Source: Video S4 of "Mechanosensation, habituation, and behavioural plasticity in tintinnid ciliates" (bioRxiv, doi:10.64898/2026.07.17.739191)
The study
The authors collect two kinds of tintinnid, single-celled marine ciliates living in a vase-like shell (lorica), from coastal plankton at Teignmouth, UK. They apply controlled mechanical stimuli to single cells and film what the cells and their cilia do.

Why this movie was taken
It shows touch stimulation of Stenosemella sp. (wild-collected, unlabelled), whose dark lorica is covered in particles. Bright-field, one view at a time. A suction pipette (left) holds the posterior end; the ciliary band, a ring of long feather-like membranelles, protrudes from the lorica opening (right). A fine glass probe (tip about 0.5-0.9 µm) enters from the right, moving 67 µm forward and back at about 400 µm/s, about 0.43 s per touch. Two recordings follow each other, each with 3 touches: first with 2 s between touches, then with no pause. Acquired at 140-250 fps; playback speed not stated. The clock is in seconds and appears to restart for the second recording (last frame 2.340 s). Scale bar 20 µm.

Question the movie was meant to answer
Does touch change the beating of the cilia, where along the band and for how long, and does the interval between touches matter?

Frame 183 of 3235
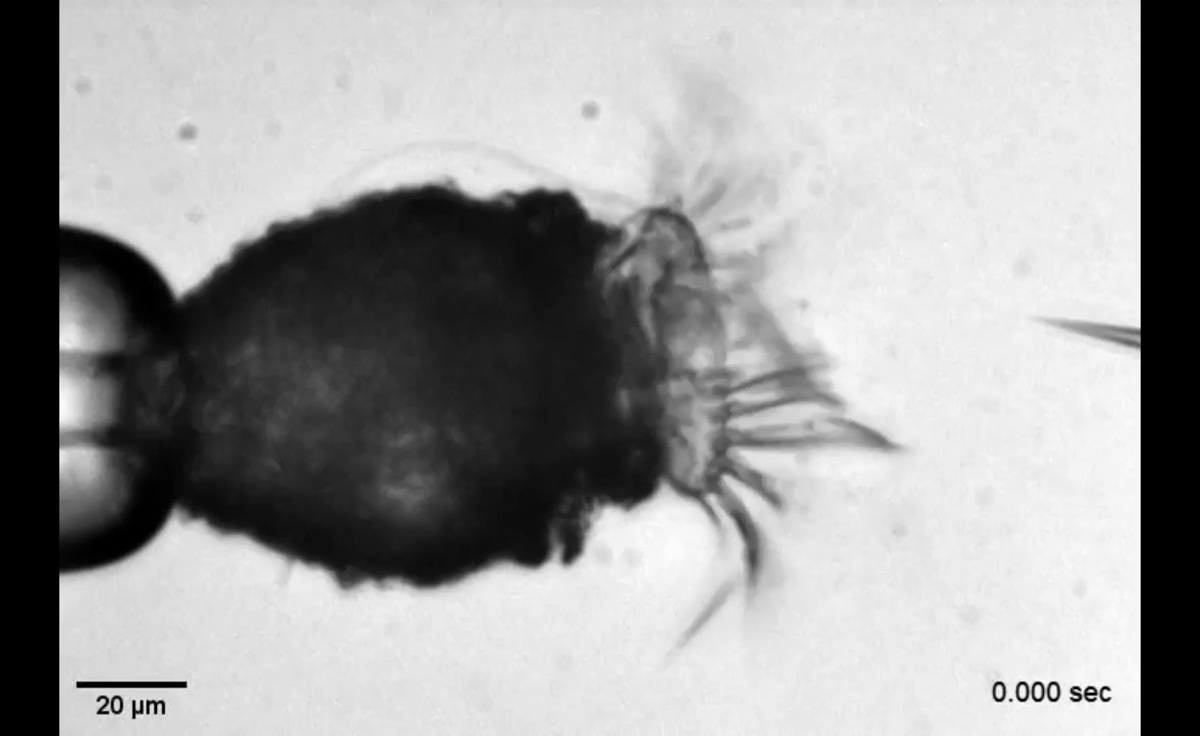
This is a single ciliate cell, Stenosemella, living in a lorica armoured with particles, which makes the shell too opaque to show the cell body inside. Only the oral end emerges from the opening, crowned by membranelles, each a compound blade of closely set ciliary rows (usually three in this group of ciliates, PMC7384128) that beats as one. In tintinnids generally, these blades beat one after another around the ring in a metachronal wave, pulling the cell through the water and drawing food toward the mouth. With the lorica held at its posterior end by suction, that beating mainly moves water, though its thrust can still push or pull the cell body within the shell.

The experiment asks whether a touch to this crown changes the beat, locally or around the whole ring, and whether rapid repeats alter the response. In Paramecium, meeting an obstacle sets off a calcium action potential: calcium enters the cilia through voltage-gated channels and reverses the power stroke (PMC9946239, PMC4588038). Whether that applies here is unknown.

At 0.000 s the cell is extended and undisturbed, with the probe still about 25 µm beyond the longest membranelle tips. The band is probably beating: membranelles on one flank are smeared by motion, while those on the other are sharp, splayed and curved to different degrees, as expected of blades at different stroke phases. A single frame cannot give beat direction or frequency. The planned 67 µm stroke should carry the tip through the membranelles to about the oral rim.

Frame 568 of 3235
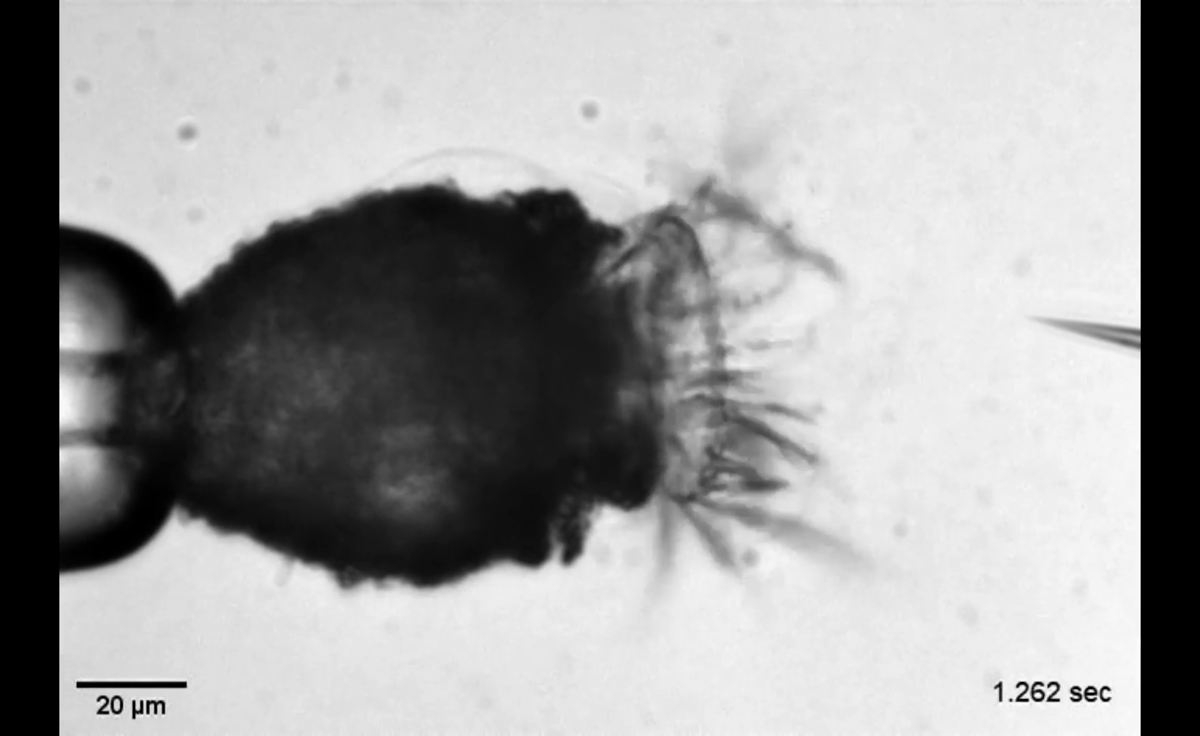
The cell answers the first touch by switching its whole visible ciliary band to a reversed beat. Before contact the blades fan out and swing back toward the lorica in a steady rhythm of about 34 beats per second. Sparse sampling would also allow 17, but an untouched Stenosemella in another recording of the study beats at about 31. At 0.592 s the pose is still ordinary; by 0.611 s, as the probe meets the outer ends of the membranelles and is still nearly 30 µm from the oral rim, blades on the opposite flank are bent into deep hooks with their ends curled forward. The same shapes appear when this species reverses spontaneously with no probe present, so touch has triggered a reversal, a power stroke probably directed forward instead of back.

Both flanks change within one sampled step of about 0.02 s, and the beat speeds up to roughly 45-50 per second. A signal that fast across the ring is probably electrical, such as a depolarisation admitting calcium to all the cilia, though voltage and calcium are not reported here. The oral rim also moves 1.5-2 µm toward the lorica while the shell stays still: a slight withdrawal, from contraction or from reversed thrust.

Hooks persist until about 0.83-0.89 s, as the probe leaves. Blades fan backward again by 0.97 s, but the rate takes until about 1.2 s to settle, so the effect outlasts the contact.

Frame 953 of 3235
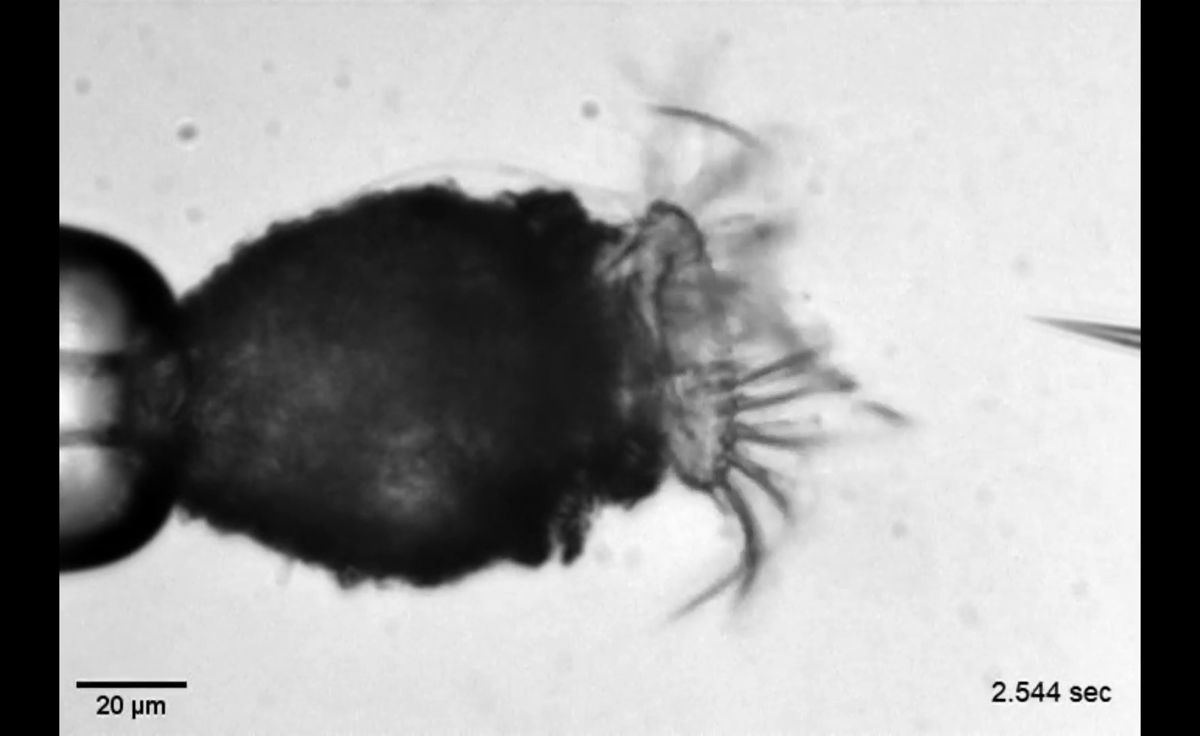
The cell spends this interval in steady, undisturbed beating while the probe stays parked ahead of it. The rate holds at about 34 beats per second on both flanks, so the crown returns to almost identical poses: 1.696 s matches 2.110 s, and 1.913 s matches 2.327 s, blade for blade along much of the band, each pair being 0.414 s or about 14 cycles apart. Such repeatability means that neighbouring membranelles hold a stable phase relationship, as in a metachronal wave, and that the beat itself keeps no trace of the first touch.

The cell body recovers more slowly than the cilia. The oral rim creeps outward throughout the interval, by about 2 µm on the flank away from the probe and less on the probe side, and ends farther out than before the touch. Forward thrust from the restored beat may be drawing the cell out against its attachment inside the lorica, or a contractile element may be relaxing; the opaque shell hides which.

At 2.544 s one flank has blades swung back toward the lorica with strong curvature, as in the ordinary stroke. Direction of bend therefore matters more than its depth: backward curves belong to the normal beat, forward hooks to the touched state.

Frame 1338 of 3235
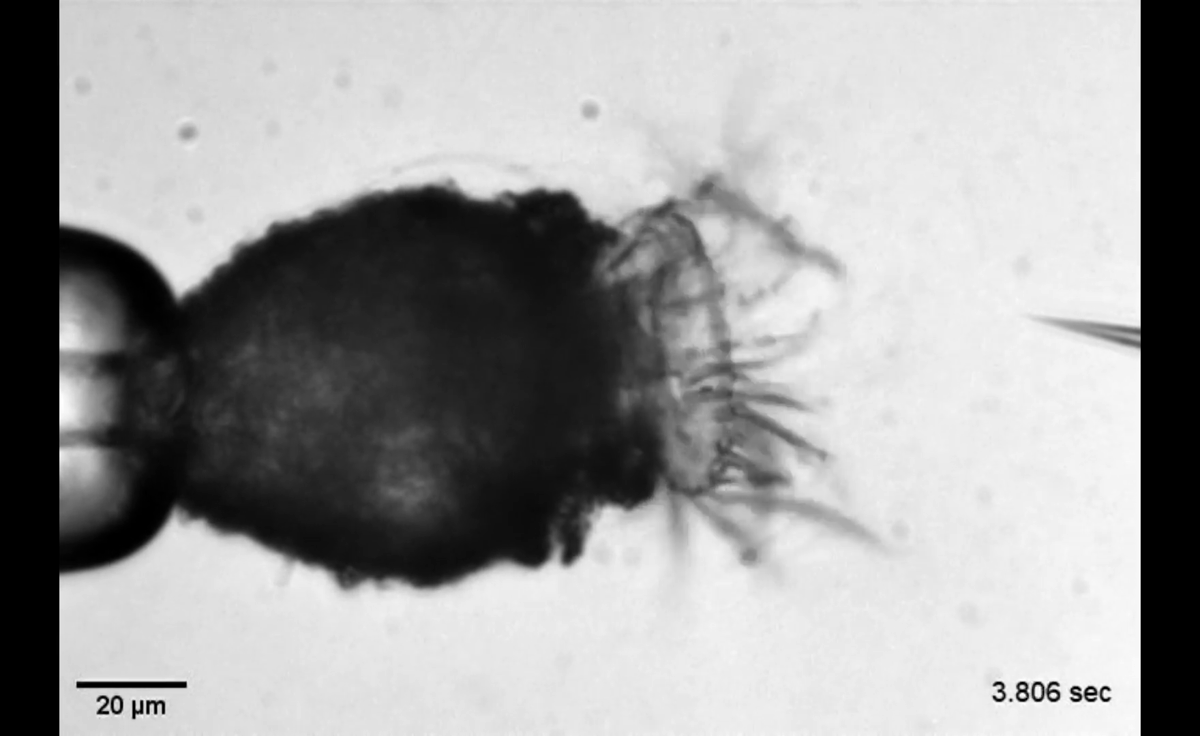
The cell reverses its ciliary beat again at the second touch, in the same form as the first. The blades make an ordinary backward-curved fan at 3.017 s; at 3.037 s, with the probe among the outer ends of the membranelles but not yet at the rim, the opposite flank is already hooked forward. Hooks and looped blades recur until about 3.25 s. The straight, bunched blades at 3.175 s, when the tip is at the rim, are one phase within this reversed beat.

The rate again rises from about 34 to roughly 45-50 per second on both flanks together. Since blades far from the probe change as soon as those beside it, a cell-wide signal such as calcium-carrying depolarisation fits better than local bending. Water pushed by the probe is a poor explanation, because the fast rhythm continues after the probe has returned to rest at 3.33 s.

The oral rim is pulled toward the lorica in step with the reversal, by nearly 3 µm on the far flank and about 1.5 µm on the probe side. That larger movement away from the contact argues against simple pushing by the probe, so the cell probably withdraws slightly by contraction or reversed thrust. Backward fanning resumes by about 3.39 s, the rate is close to baseline by 3.6 s, and the rim is creeping outward again. Response and recovery resemble those to the first touch, so a 2 s rest leaves no obvious fading.

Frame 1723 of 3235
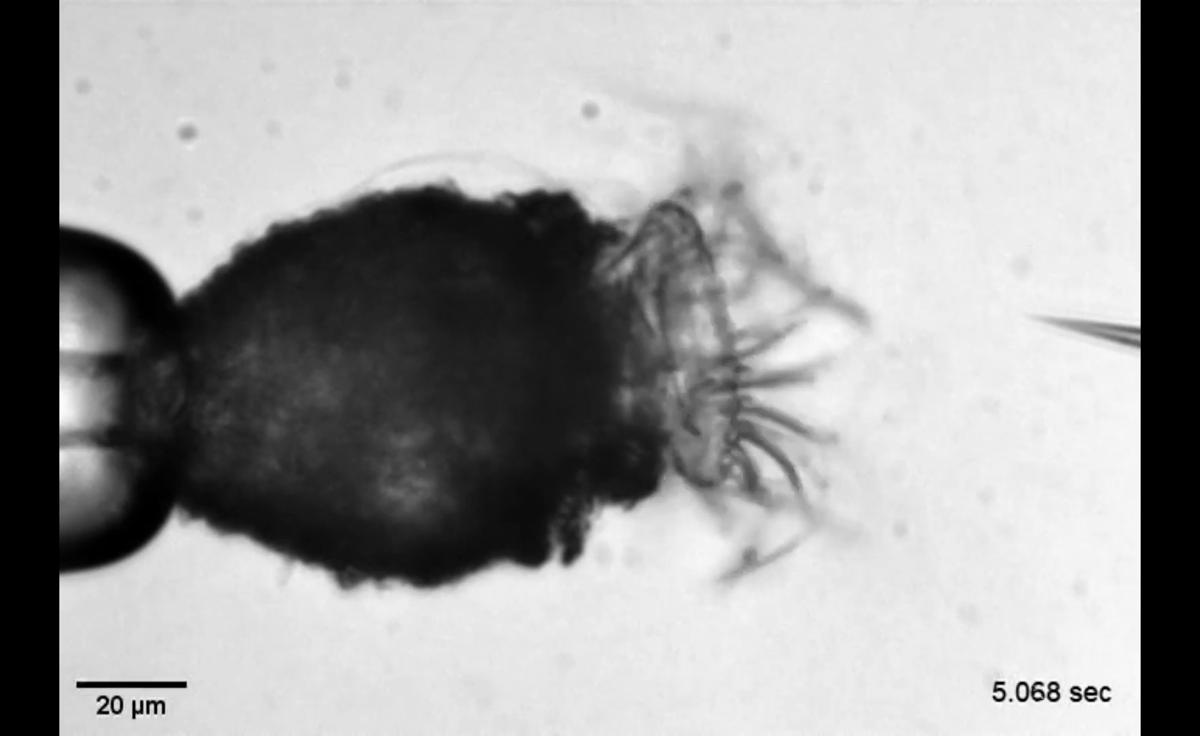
The cell beats without contact throughout this interval, the rest after the second touch, with the probe withdrawn. Its ordinary waveform is fully restored, with blades fanning and curving back toward the lorica, and the rate settles the last fraction of the way. Over the same 0.414 s gap, the membranelles match only loosely at first (3.806 and 4.220 s; 4.023 and 4.437 s), with blades on one flank differing in reach and curl. Later they match almost blade for blade (4.437 and 4.851 s; 4.654 and 5.068 s).

The looser early matches fit a beat about 0.2 per second faster than the 33.8 per second it settles to by about 4.2 s, roughly 1 s after contact. A small residue of the touch signal, such as calcium still being cleared from the cilia, could explain that; so could spontaneous variation.

The oral rim goes on creeping out of the lorica, by about another 1 µm on the flank away from the probe, and is nearly steady by the end. The cilia thus recover their stroke within a fraction of a second, while the cell body takes about 2 s to regain its extended position.

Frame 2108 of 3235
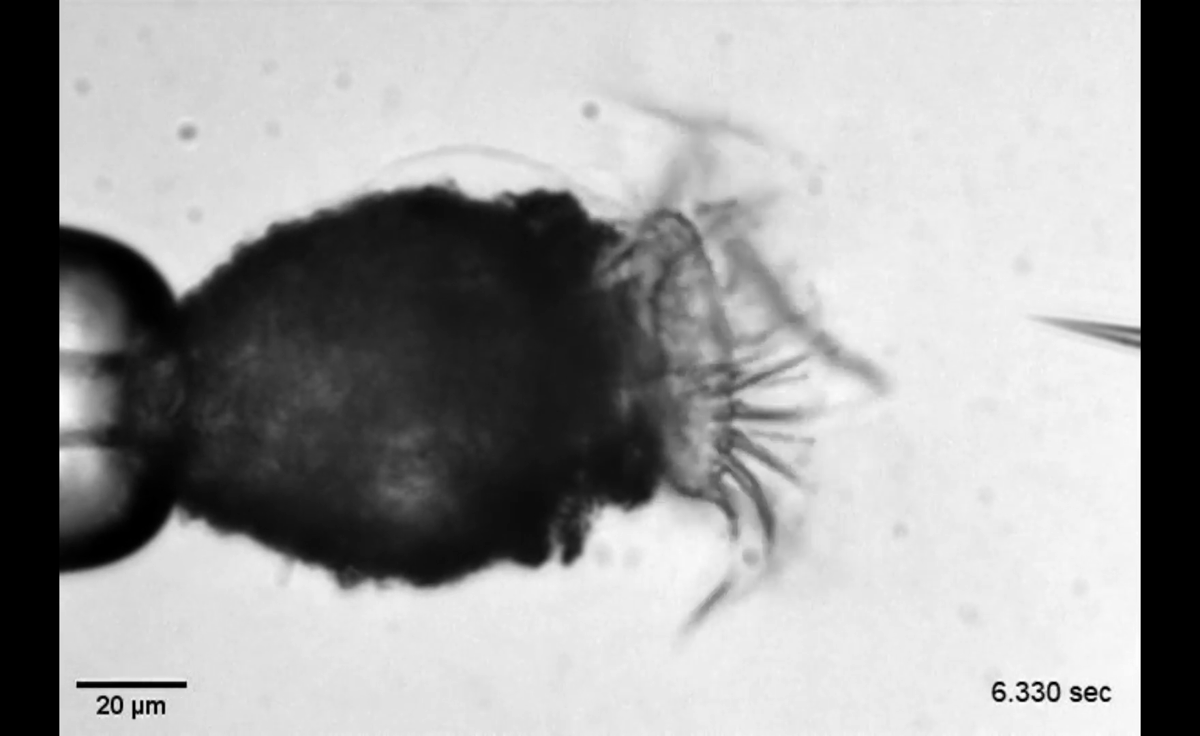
The cell answers the third touch with a third reversal of the whole visible band, as strong as the earlier two. At 5.462 s the blades still fan in the ordinary way. At 5.482 s, with the probe tip about 40 µm short of the rim and near the sweep of the longest blades, the far flank is already straight and bunched forward; by 5.502 s a blade curls into a tight hook. Hooks and loops recur until about 5.80 s, including the one at 5.699 s, and the beat again runs at roughly 45-50 per second instead of 34.

So early an onset suggests that slight contact with the outermost blades, or water pushed ahead of the probe, is enough to trigger the response. The change is active rather than passive bending, because it persists as the probe leaves and both flanks share it.

The oral rim steps inward once more, by about 3.5 µm on the far flank and 2 µm near the probe, then re-extends as backward beating returns. Coordinated fanning is back by 5.84-5.92 s and the rate is close to baseline by about 6.0 s. With 2 s of rest between touches, the three responses are alike in form, rate and duration (about 0.3 s of reversed beating each), so neither build-up nor habituation is evident.

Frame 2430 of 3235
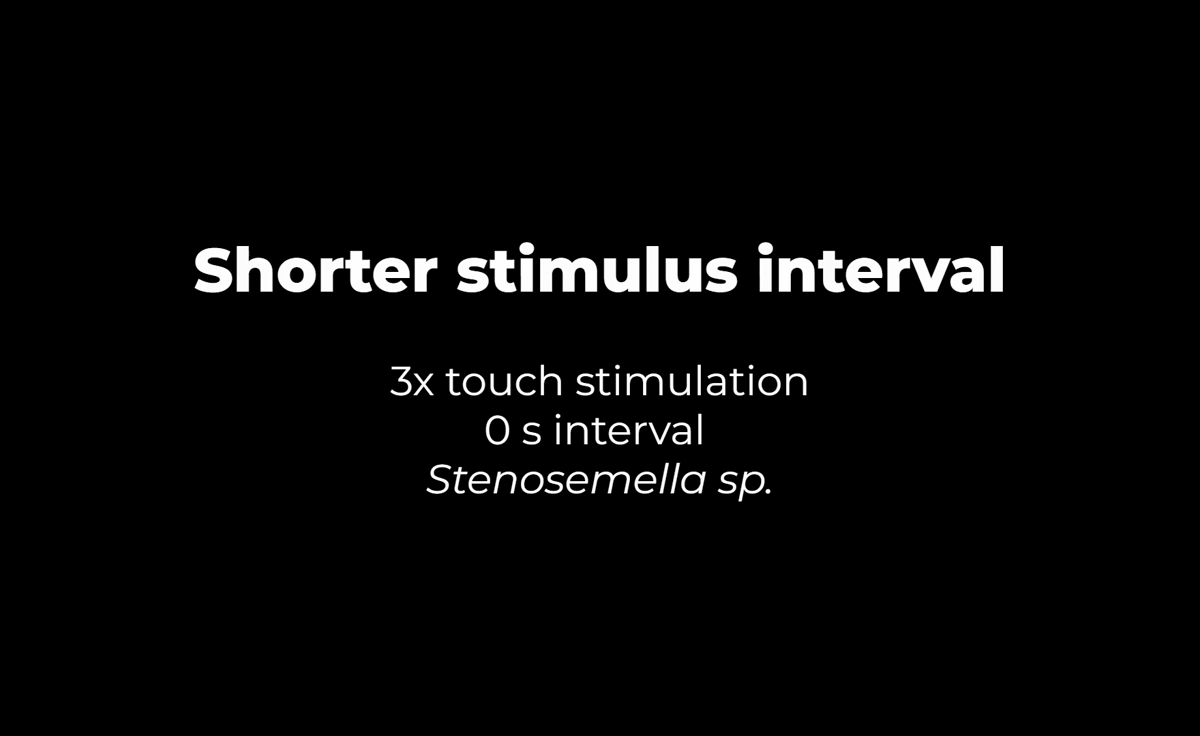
The cell beats steadily through its rest after the third touch, until this recording ends. From 6.330 to 7.218 s, six views taken 0.178 s apart show nearly the same pose, with one flank's membranelles fanned and a blade at its edge curved back. This is not an arrest: between those views the blades run through their full stroke, and 0.178 s is simply six cycles of a beat at about 34 per second, just as 0.414 s is fourteen.

The rate is the same as before any touch and between touches, to within a few tenths of a beat per second, so three spaced touches leave no lasting change in rhythm or coordination. The cell therefore has dozens of normal cycles between one reversal and the next, ample for a calcium signal to be cleared if calcium drives it.

The oral rim creeps outward again, by roughly 1 µm on the flank away from the probe, ending about 2.5 µm beyond its position at the start of the recording. The cell is thus, if anything, more extended after its three small withdrawals.

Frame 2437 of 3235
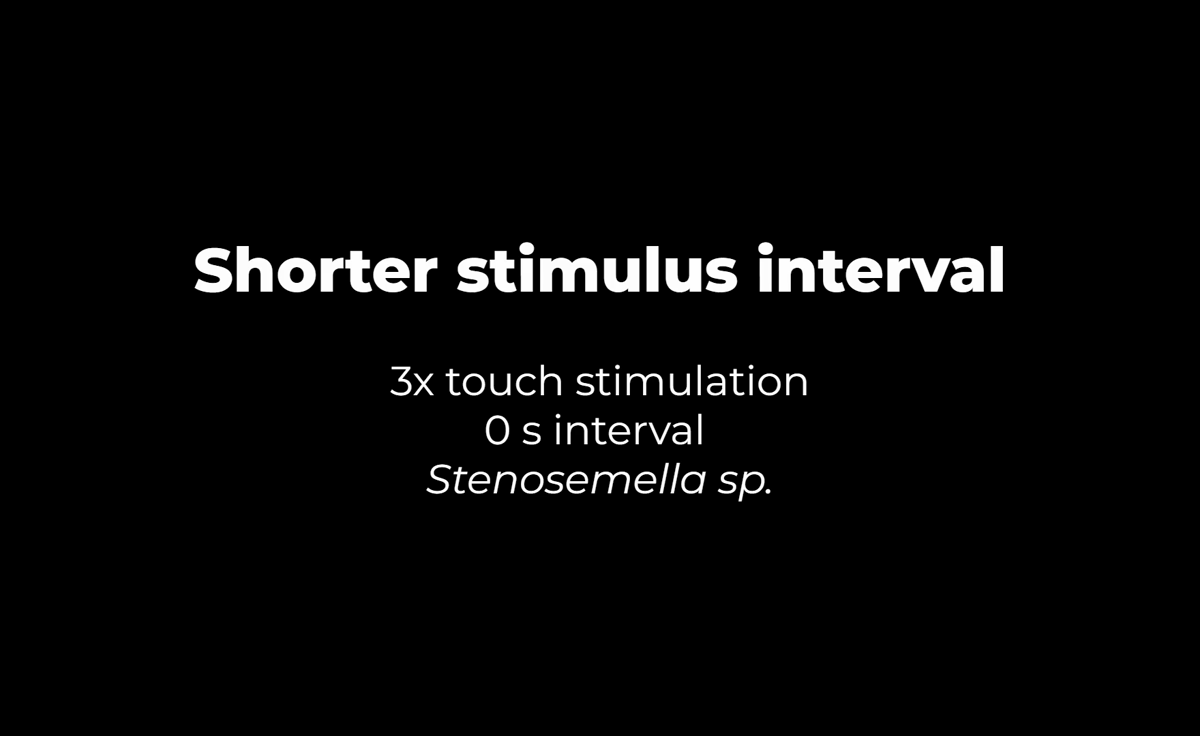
No cell is in view here, only the title card announcing three touches to Stenosemella with no pause, so this interval adds no evidence about the cilia. The card doesn't say whether the same cell is used again.

The new schedule does sharpen the test. At about 0.43 s per touch, three back-to-back touches take roughly 1.3 s, and contact returns well under half a second after each withdrawal. In the first recording each touch gave about 0.3 s of reversed beating, the beat rate took about 0.5-0.6 s from contact to return near baseline, and the oral rim took about 2 s to re-extend. The next touches should therefore arrive after the waveform has recovered but before the rate and the cell position have. If leftover calcium adds up, the reversals should lengthen or fuse into one. If the channels instead desensitise, later reversals should shorten or weaken. If recovery is fast enough, each touch should act alone.

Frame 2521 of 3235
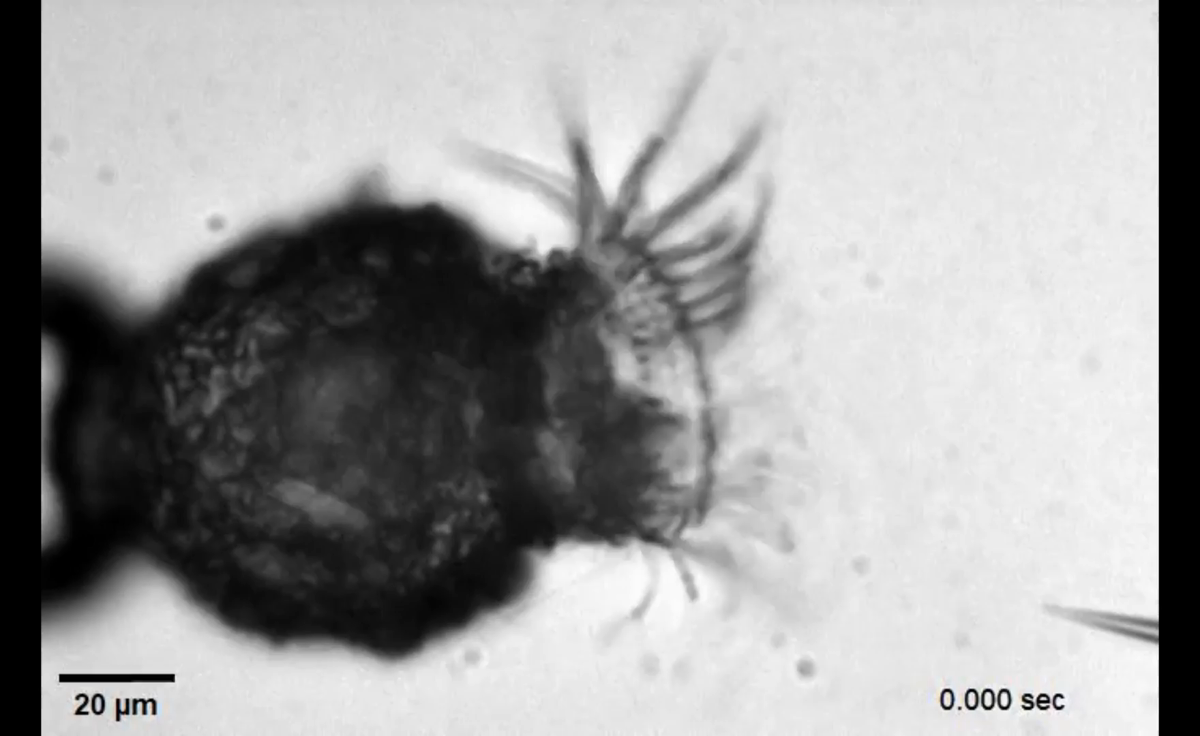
The cell starts the second recording undisturbed, with its oral end extended beyond the lorica collar and its membranelles deployed, so it is ready to feed or swim rather than retracted. It is probably beating. Along the flank farther from the probe, neighbouring blades form a graded series, from bent back toward the lorica, through outstretched, to curved forward over the mouth, as expected if each blade lags its neighbour in a metachronal wave. On the probe side the blades are faint and smeared, by motion or because they lie out of focus, so changes there will be harder to read.

At 0.000 s the probe tip is about 60 µm from the oral rim. The 67 µm stroke should therefore carry it through the probe-side membranelles to about the rim. This single frame is the only pre-touch baseline so far: it cannot give beat rate or direction, and shows no touch response yet.

